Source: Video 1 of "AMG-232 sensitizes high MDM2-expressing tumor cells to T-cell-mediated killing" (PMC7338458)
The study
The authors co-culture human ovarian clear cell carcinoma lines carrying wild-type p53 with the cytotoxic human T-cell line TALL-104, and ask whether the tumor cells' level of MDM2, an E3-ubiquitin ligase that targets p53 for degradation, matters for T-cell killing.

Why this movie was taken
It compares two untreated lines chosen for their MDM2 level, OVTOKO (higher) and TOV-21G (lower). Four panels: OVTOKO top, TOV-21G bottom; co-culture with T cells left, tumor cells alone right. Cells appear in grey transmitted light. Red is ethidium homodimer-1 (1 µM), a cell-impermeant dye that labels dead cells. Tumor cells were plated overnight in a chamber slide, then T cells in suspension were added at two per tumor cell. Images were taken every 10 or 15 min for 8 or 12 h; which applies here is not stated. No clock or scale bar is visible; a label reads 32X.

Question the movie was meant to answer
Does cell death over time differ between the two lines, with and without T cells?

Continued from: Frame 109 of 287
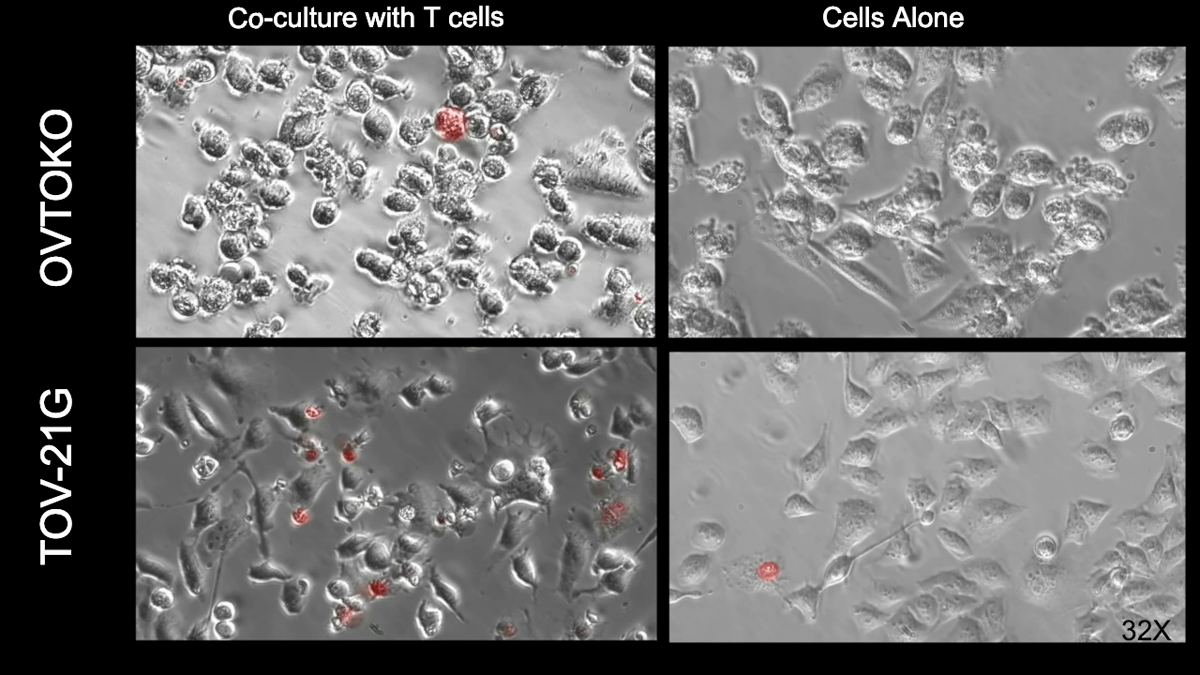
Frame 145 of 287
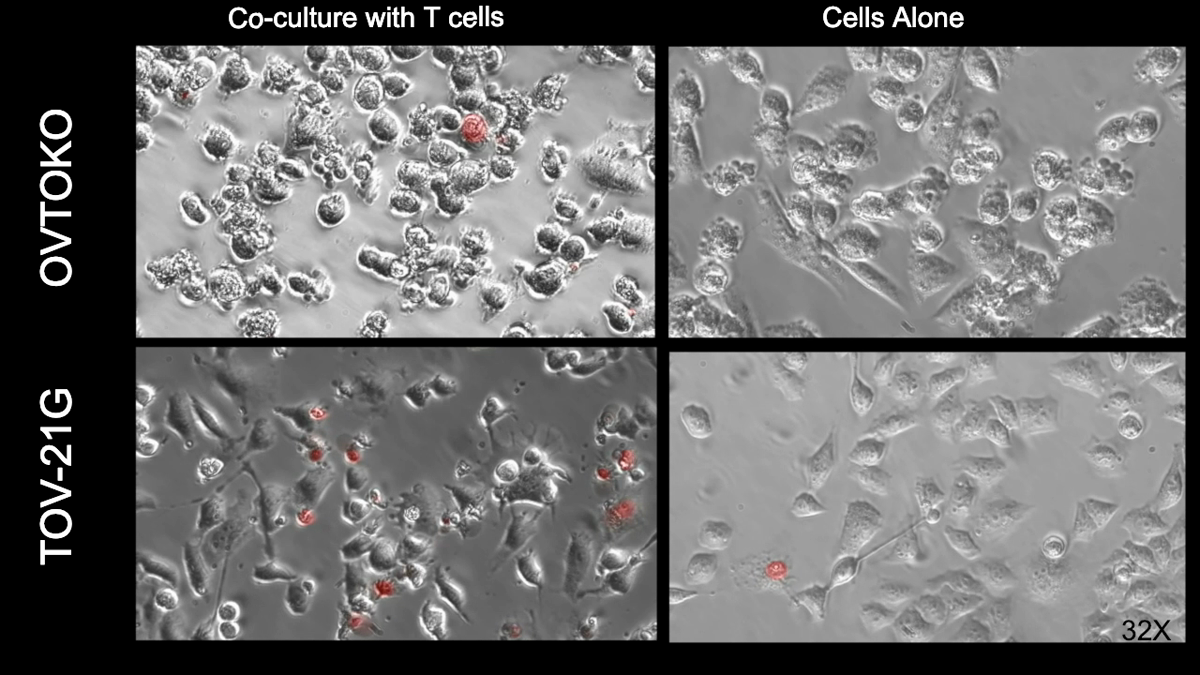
OVTOKO cells with T cells show one cell swelling before any dye enters it: at the end of the interval, a granular cell near the upper edge puts out a pale, smooth balloon about as wide as itself within one time point, and both balloon and cell still exclude ethidium homodimer-1. Water entry through a damaged or poorly regulated membrane could inflate it before the membrane admits much dye, though a large reversible bleb is possible. The bright speck next to it belongs to a separate small body.

TOV-21G death with T cells slows without stopping. The broad, diffuse far-side site becomes stronger and more compact, as expected if dye is filling a leaky tumor-cell nucleus or its chromatin is collapsing, and a few small sites, including a small round cell with a pale halo, become faintly positive. No large cell there is newly and clearly labelled.

The older OVTOKO corpse is jostled and is rounder and slightly smaller now. A positive speck stays with a neighbour that rounds up and then elongates again without labelling. This favours a dead fragment carried by a living cell over rupture of that cell, and shows that rounding can be reversible.

TOV-21G alone keeps one dead cell, and OVTOKO alone stays unlabelled.

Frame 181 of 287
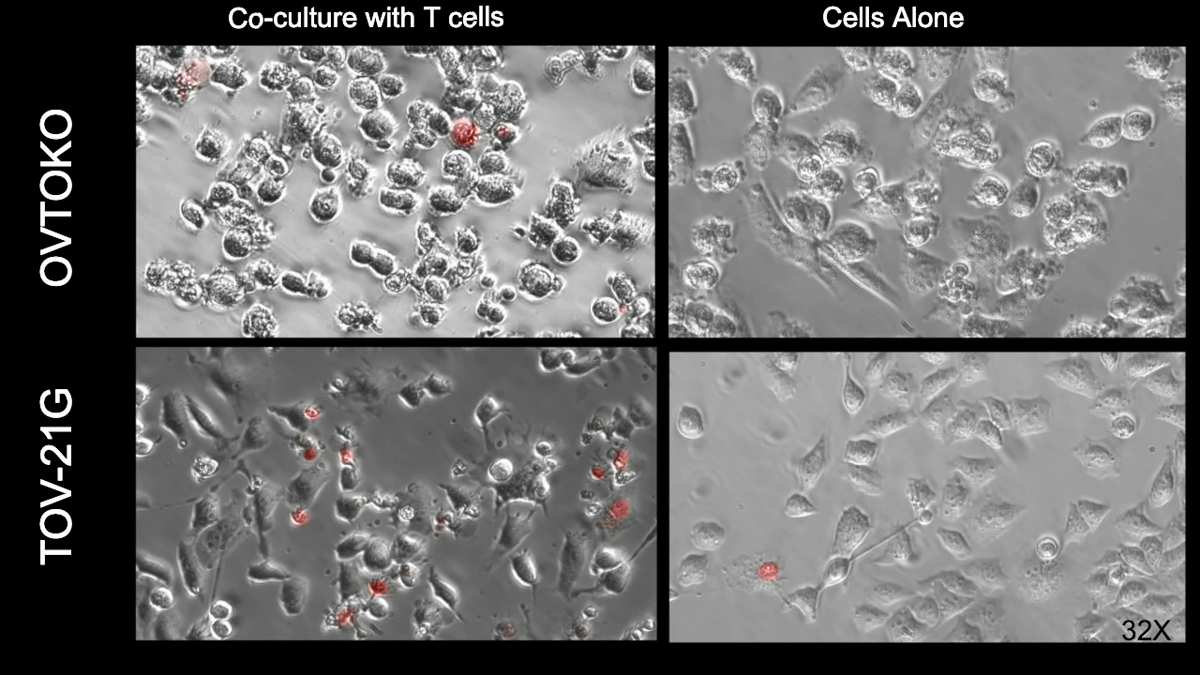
OVTOKO cells with T cells now gain a second large dead cell, and its order of events is clear: it swelled first and leaked later. The pale balloon already present at the start excludes ethidium homodimer-1 for about two time points, probably 20 to 30 minutes; then dye spreads through it and strengthens step by step, over the granular remnant too. This fits a cell taking in water until its membrane fails, by gasdermin pores, necroptosis or late apoptosis. In other work granzyme B can cut gasdermin E and so cause swelling and lysis [PMC7794676], but nothing here reports the route, and no identifiable T cell is seen attacking it.

TOV-21G with T cells also loses a large cell, without the dye showing it. A compact, bright-rimmed cell collapses within one time point into a flat, granular remnant with a thin, pale balloon at its side, and it never recovers its rim, yet label is not visible in it. A small round body lies at its base, possibly a T cell. The dye therefore undercounts death. A small round cell on a nearby large clump also becomes faintly positive, perhaps a dying T cell.

TOV-21G alone keeps one dead cell, and a broad cell touching the spindle-shaped one there contracts. OVTOKO alone remains unlabelled.

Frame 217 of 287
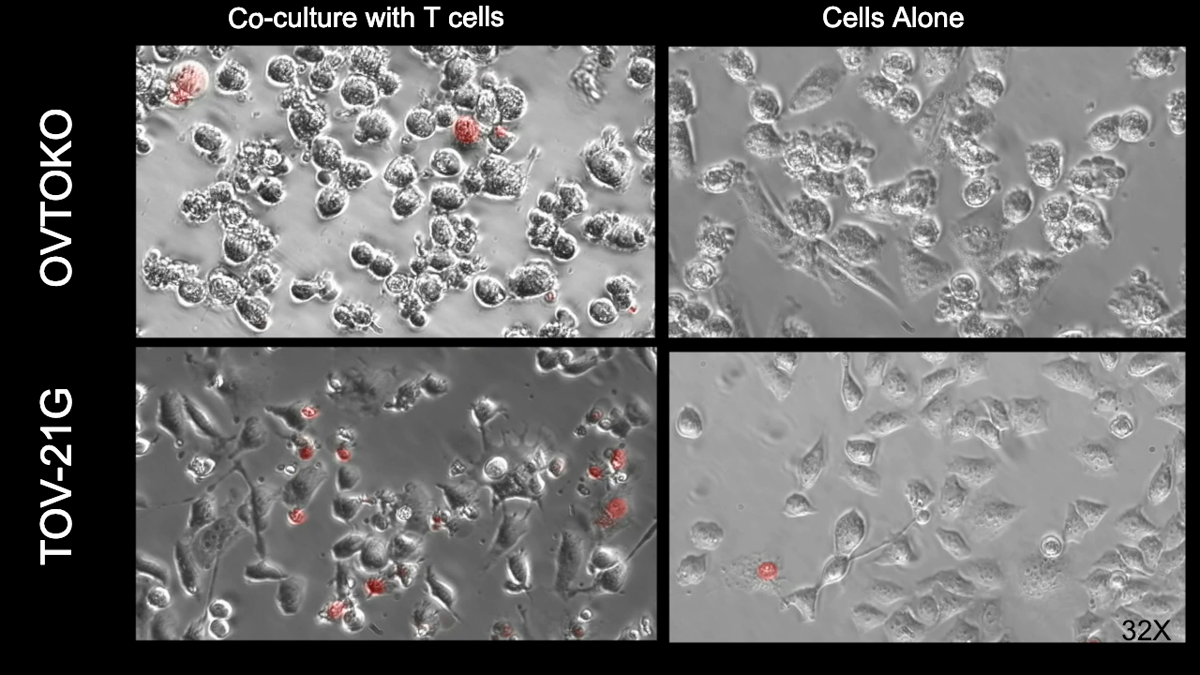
OVTOKO cells with T cells add no further large dead cell, while the most recent corpse completes its swelling. Its pale region rounds early into a sharply bounded balloon and then holds that shape, as expected when a dead cell takes in water and its detached membrane stays largely whole. Ethidium homodimer-1 is strongest in the granular mass at one side, probably the collapsed nucleus, and faint across the balloon, where little DNA is likely. Nearby, a broad, fibrous-edged cell retracts into a compact body yet excludes the dye, so contraction again comes without rupture.

Among TOV-21G cells with T cells, small shape-changing bodies, probably T cells, keep moving over a large tumor-cell clump. The clump keeps the concave, anchored edge and corner fibers it has had since early on, and its body excludes dye, so contact alone does not mean quick death. A small round cell on it takes up more dye. Late on, faint label also begins at the base of the cell that collapsed earlier, about nine time points after its outline failed.

TOV-21G alone keeps one obvious dead cell; the broad cell beside the spindle-shaped one finishes rounding into a teardrop while staying attached. A faint label starts at its lower edge. OVTOKO alone stays unlabelled.

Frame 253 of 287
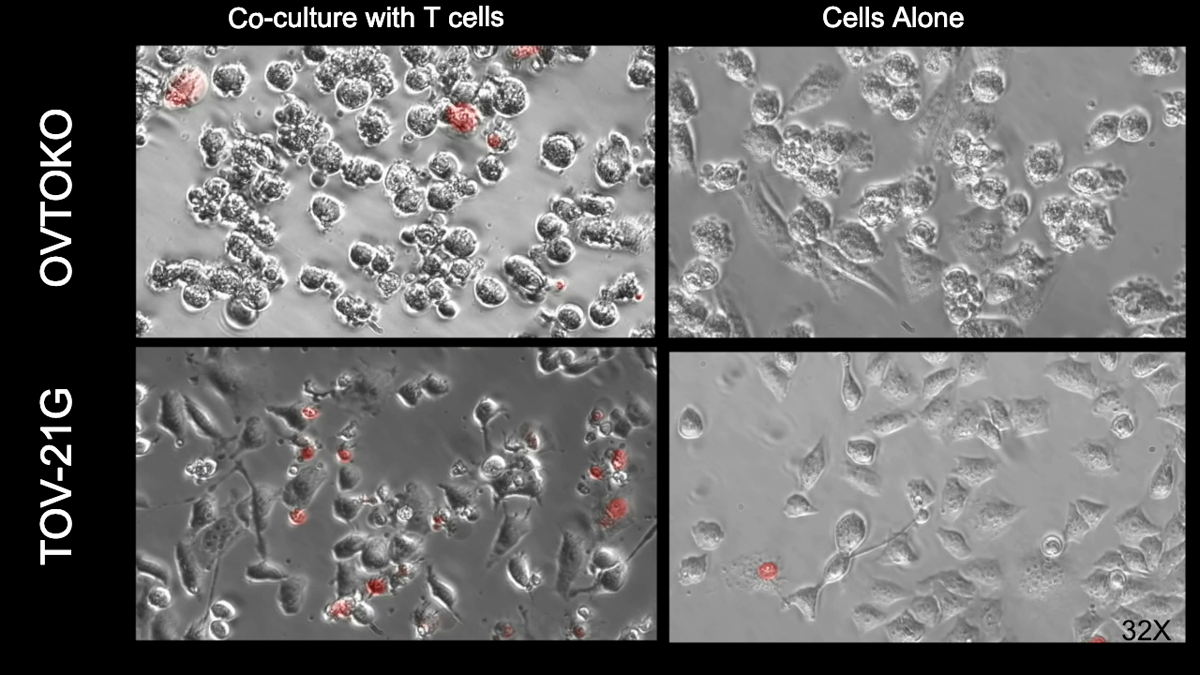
OVTOKO cells with T cells show a further labelled cell late in the interval at the top edge. A ragged body there carries faint ethidium homodimer-1 from about a third of the way through, and by the end a broad patch is in view. It could be a third large death or a corpse drifting in from outside; the early faint label favours a corpse already leaking. The ballooned corpse has become narrower and creased, so its sac is soft; neighbours pressing on it or loss of fluid could do this.

Elsewhere a smooth, dark sphere about as wide as a tumor cell appears against the lower clump within one time point and stays unlabelled. It may be a detached round cell drifting in or a large bleb.

TOV-21G with T cells adds no clear large death, though the cell that collapsed earlier becomes faintly positive. A small body beside a pair of joined tumor cells rounds up, stretches into a teardrop with a long trailing process, then bends, travelling one to two tumor-cell widths between late time points. The trailing process resembles a uropod, so this is almost certainly a crawling T cell.

TOV-21G alone now shows a second clearly labelled site at its lower edge, faint earlier, so background death there is not a single-cell event. OVTOKO alone stays unlabelled.

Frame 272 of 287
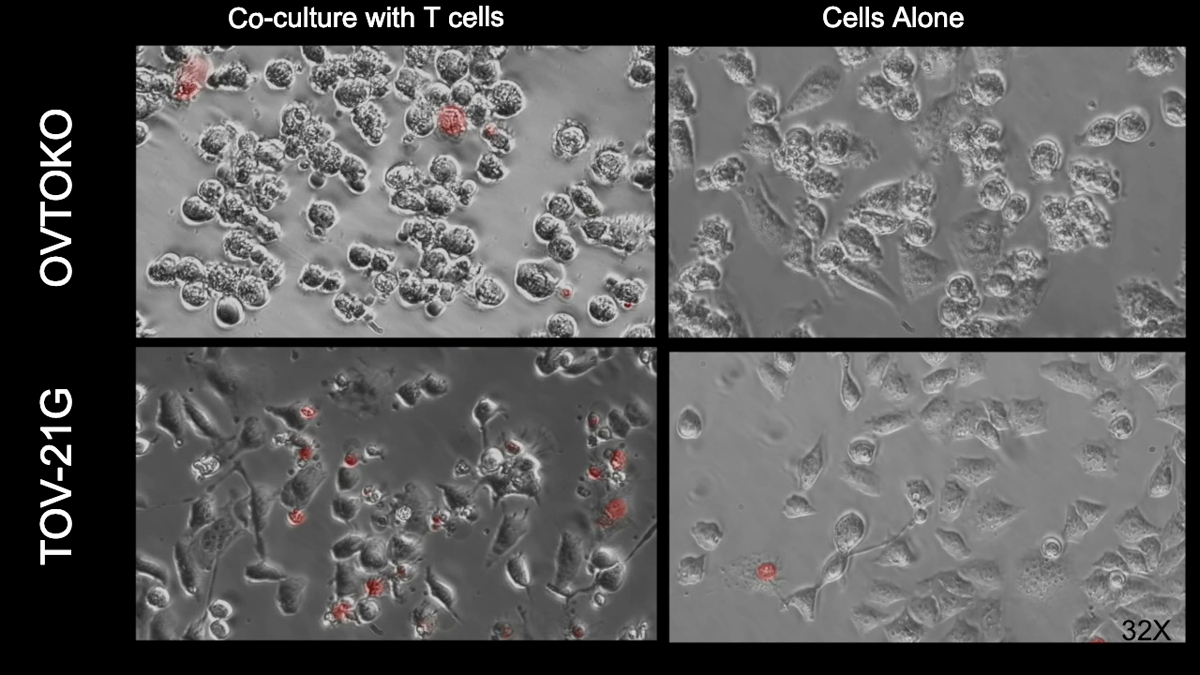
OVTOKO cells with T cells add no new membrane rupture. The labelled patch at the top edge persists at first, then is no longer visible, so it probably belongs to a corpse drifting across the edge of the view; loss of ethidium homodimer-1 would not mean recovery. The ballooned corpse rounds up again before narrowing, which argues against a torn, emptied membrane and fits a flexible sac pushed by moving neighbours. The smooth sphere on the lower clump looks briefly wider and blurred, then compact again, and excludes dye throughout, so its membrane probably stayed intact.

Among TOV-21G cells, the crawling body, probably a T cell, does not stop: it stretches into a slender strip along a tumor cell, reaches the remains of an already labelled cell, and rounds up against them. A second small round body that it had been near simply stays in place. Attaching to a corpse shows that contact at this stage need not be an attack. The body long docked on the other shrunken, labelled cell also shifts to its side, and by the end is only loosely in contact, as a T cell leaving a dead target might be.

Existing deaths persist, with no clear large new one; both tumor-only cultures keep their earlier death pattern.

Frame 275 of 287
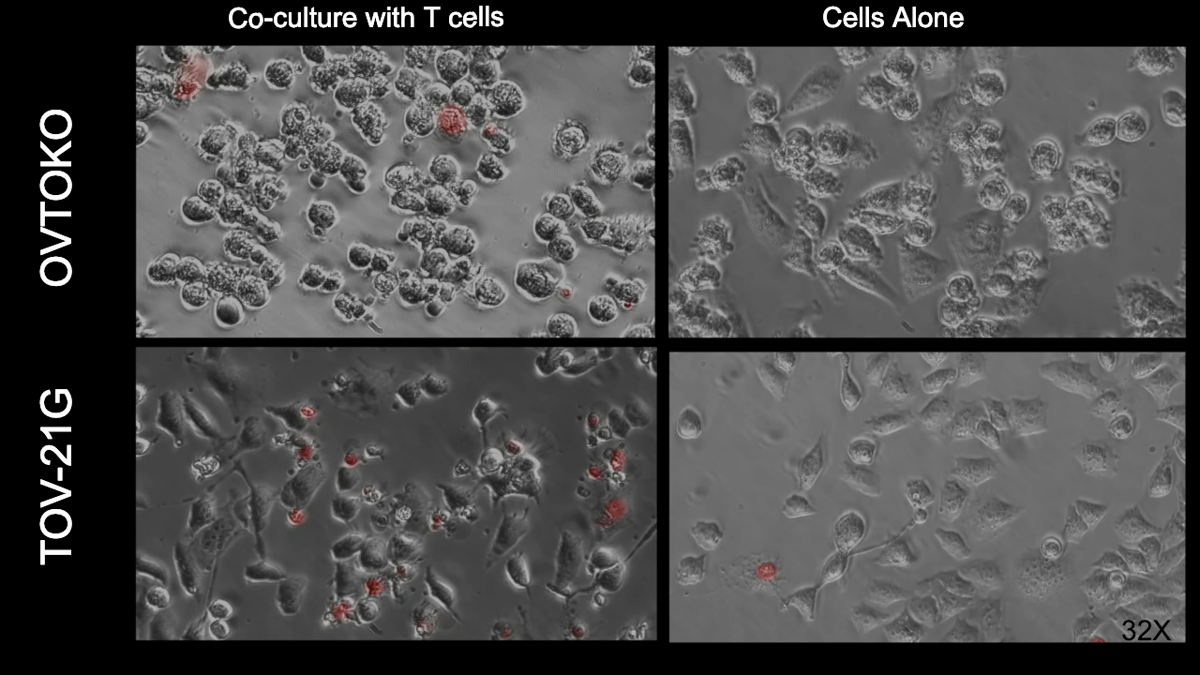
The four cultures do not visibly change: every cell keeps its outline and neighbours while all panels dim slightly together, so this is probably one time point being held while the movie begins to fade. The weaker ethidium homodimer-1 signal therefore does not mean that corpses are losing dye or that killing has stopped.

This is the last bright view for comparing the cultures. TOV-21G with T cells holds roughly 15 labelled sites, against two for TOV-21G alone. OVTOKO with T cells holds two large corpses and a few specks, against none alone. Membrane rupture is thus commoner with T cells in both lines, and more so in the lower-MDM2 line. That fits p53 being freer to promote apoptosis there, but the movie measures neither p53 nor MDM2 activity. Many TOV-21G sites are small and could be dead T cells or fragments, the lines differ in other ways, and intact cells may already be committed to die.

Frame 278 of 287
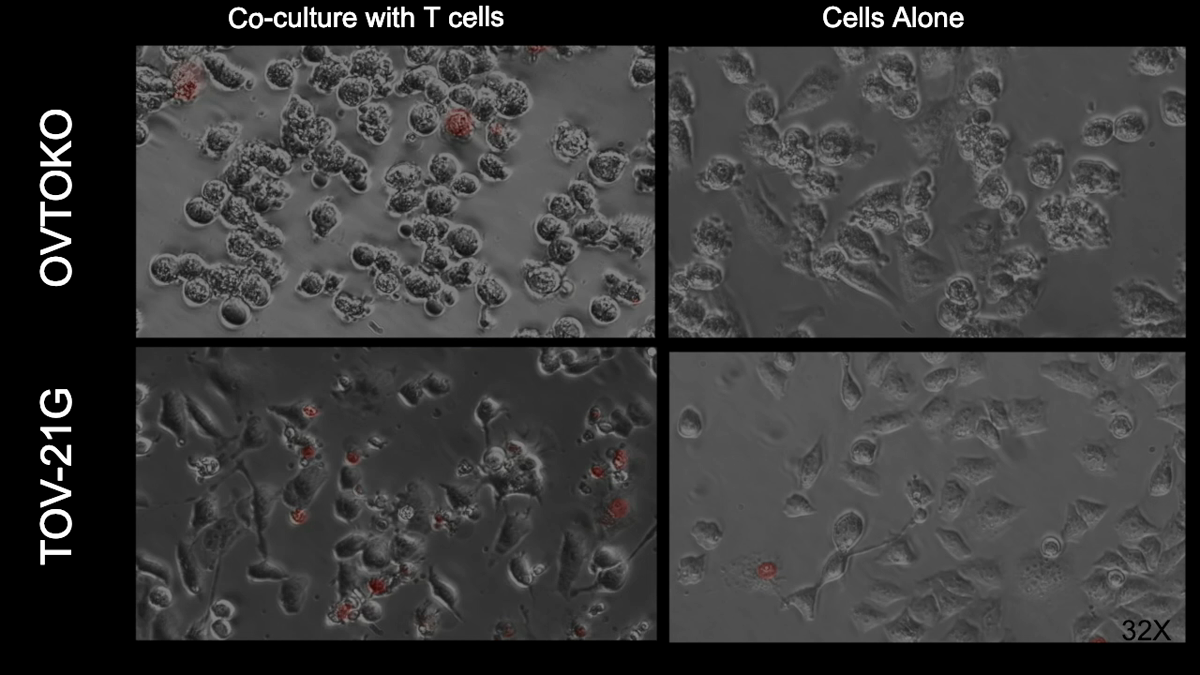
OVTOKO cells with T cells take one more step of fast remodelling as the movie fades. In the upper clump, loosely arranged granular cells pack into a tighter mass, and a neighbour is left apart with a ragged fringe. All exclude ethidium homodimer-1, so this is probably cortical contraction and changing adhesion in cells with intact membranes. OVTOKO alone also shifts and packs together, so T cells are not required.

The label at the top edge returns, supporting a corpse that drifts in and out of view rather than a new death. The ballooned corpse changes outline again, as a flexible dead sac jostled by neighbours would. One small speck near the lower edge is no longer visible although the small round body that carried it is still there; the fade, or rotation out of focus, could hide it.

TOV-21G keeps its existing deaths, many with T cells and two alone, leaving the comparison between lines unchanged.

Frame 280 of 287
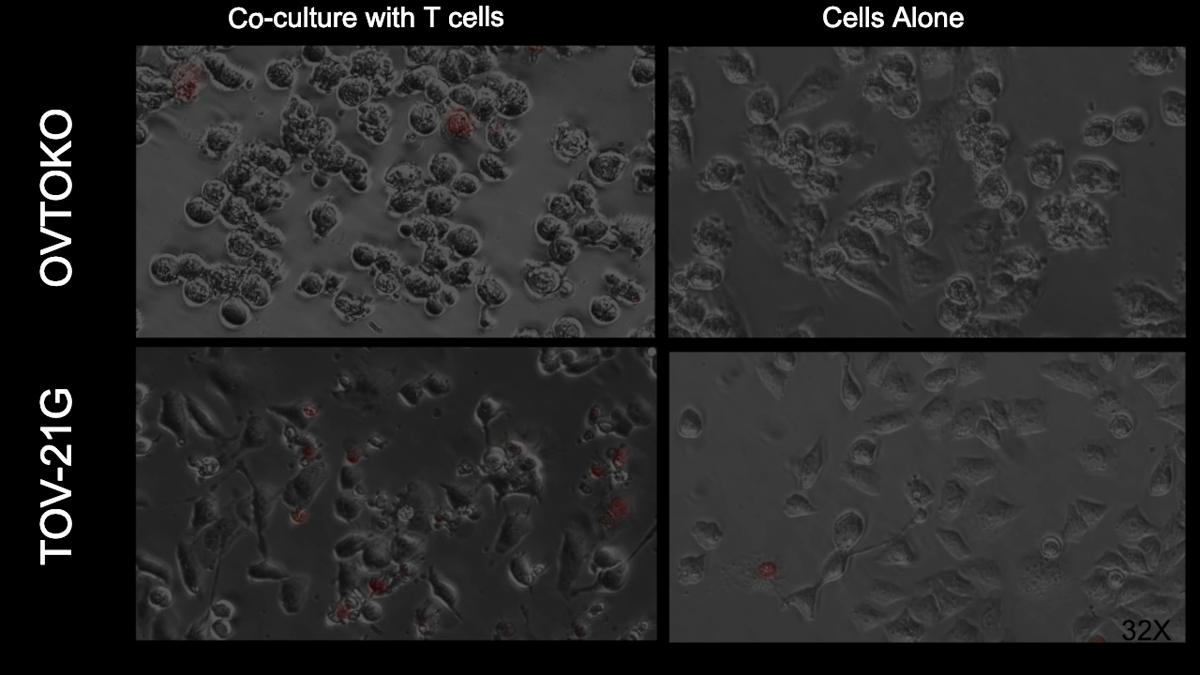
None of the four cultures visibly advances: every cell keeps its outline and neighbours, including the tightly packed OVTOKO clump and the ragged-fringed cell beside it, both of which had just been remodelling. All panels dim together, so this is probably one time point held during the fade, and the stillness does not mean that cell contraction or T-cell activity has stopped.

The weaker ethidium homodimer-1 signal is likewise no sign of corpses losing DNA or resealing their membranes. The ballooned OVTOKO corpse keeps its stained granular mass and paler surround, and the label at the top edge is still there. TOV-21G keeps its scattered dead cells or fragments with T cells and its two sites alone, while OVTOKO alone stays unlabelled. The endpoint comparison therefore stands: more membrane rupture with T cells, especially in TOV-21G, with MDM2's role untested here.

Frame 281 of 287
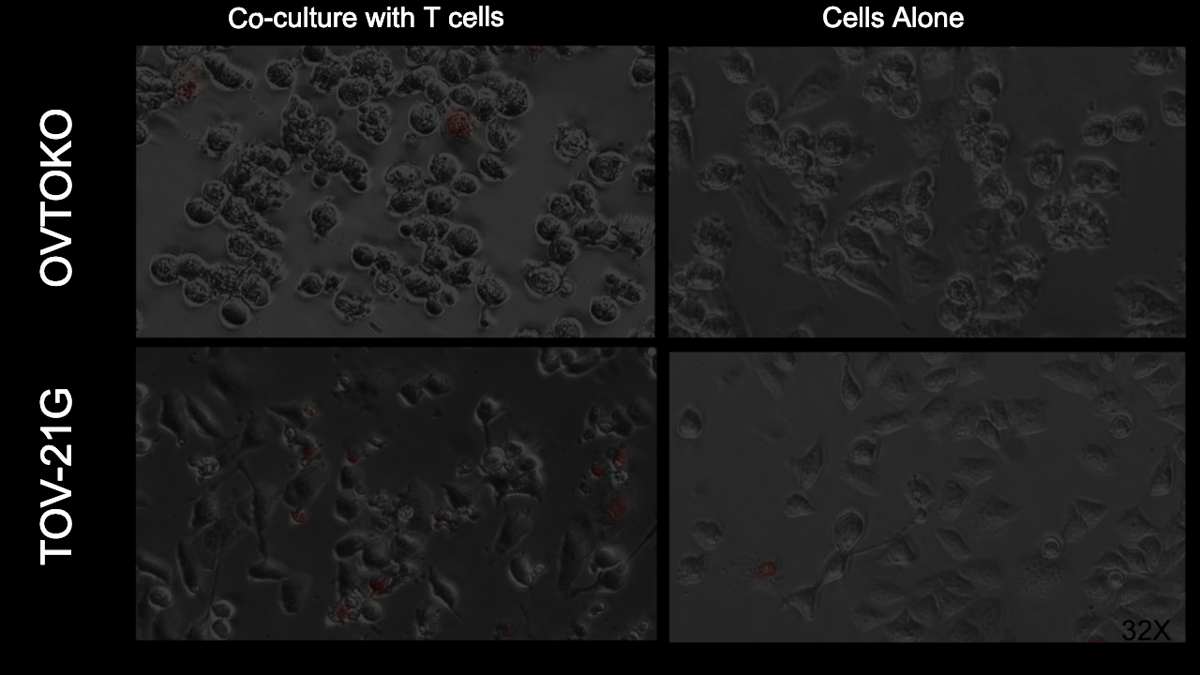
The four cultures do not visibly change: in the OVTOKO co-culture, the packed granular clumps, the ragged-fringed cell beside them and the smooth round cell at the clump's lower edge all keep their outlines and contacts. These cells were remodelling from one time point to the next, so the stillness is probably the same time point held while the movie fades, not a halt in contraction or T-cell activity.

Ethidium homodimer-1 weakens along with the transmitted-light image, so corpses are not losing dye. The same dead cells can still be made out: the large OVTOKO corpses with T cells, the scattered TOV-21G sites with T cells, and the main corpse in TOV-21G alone. From here, faint labels will drop below visibility first, so the earlier, brighter images remain the fairer basis for comparing death between the lines.

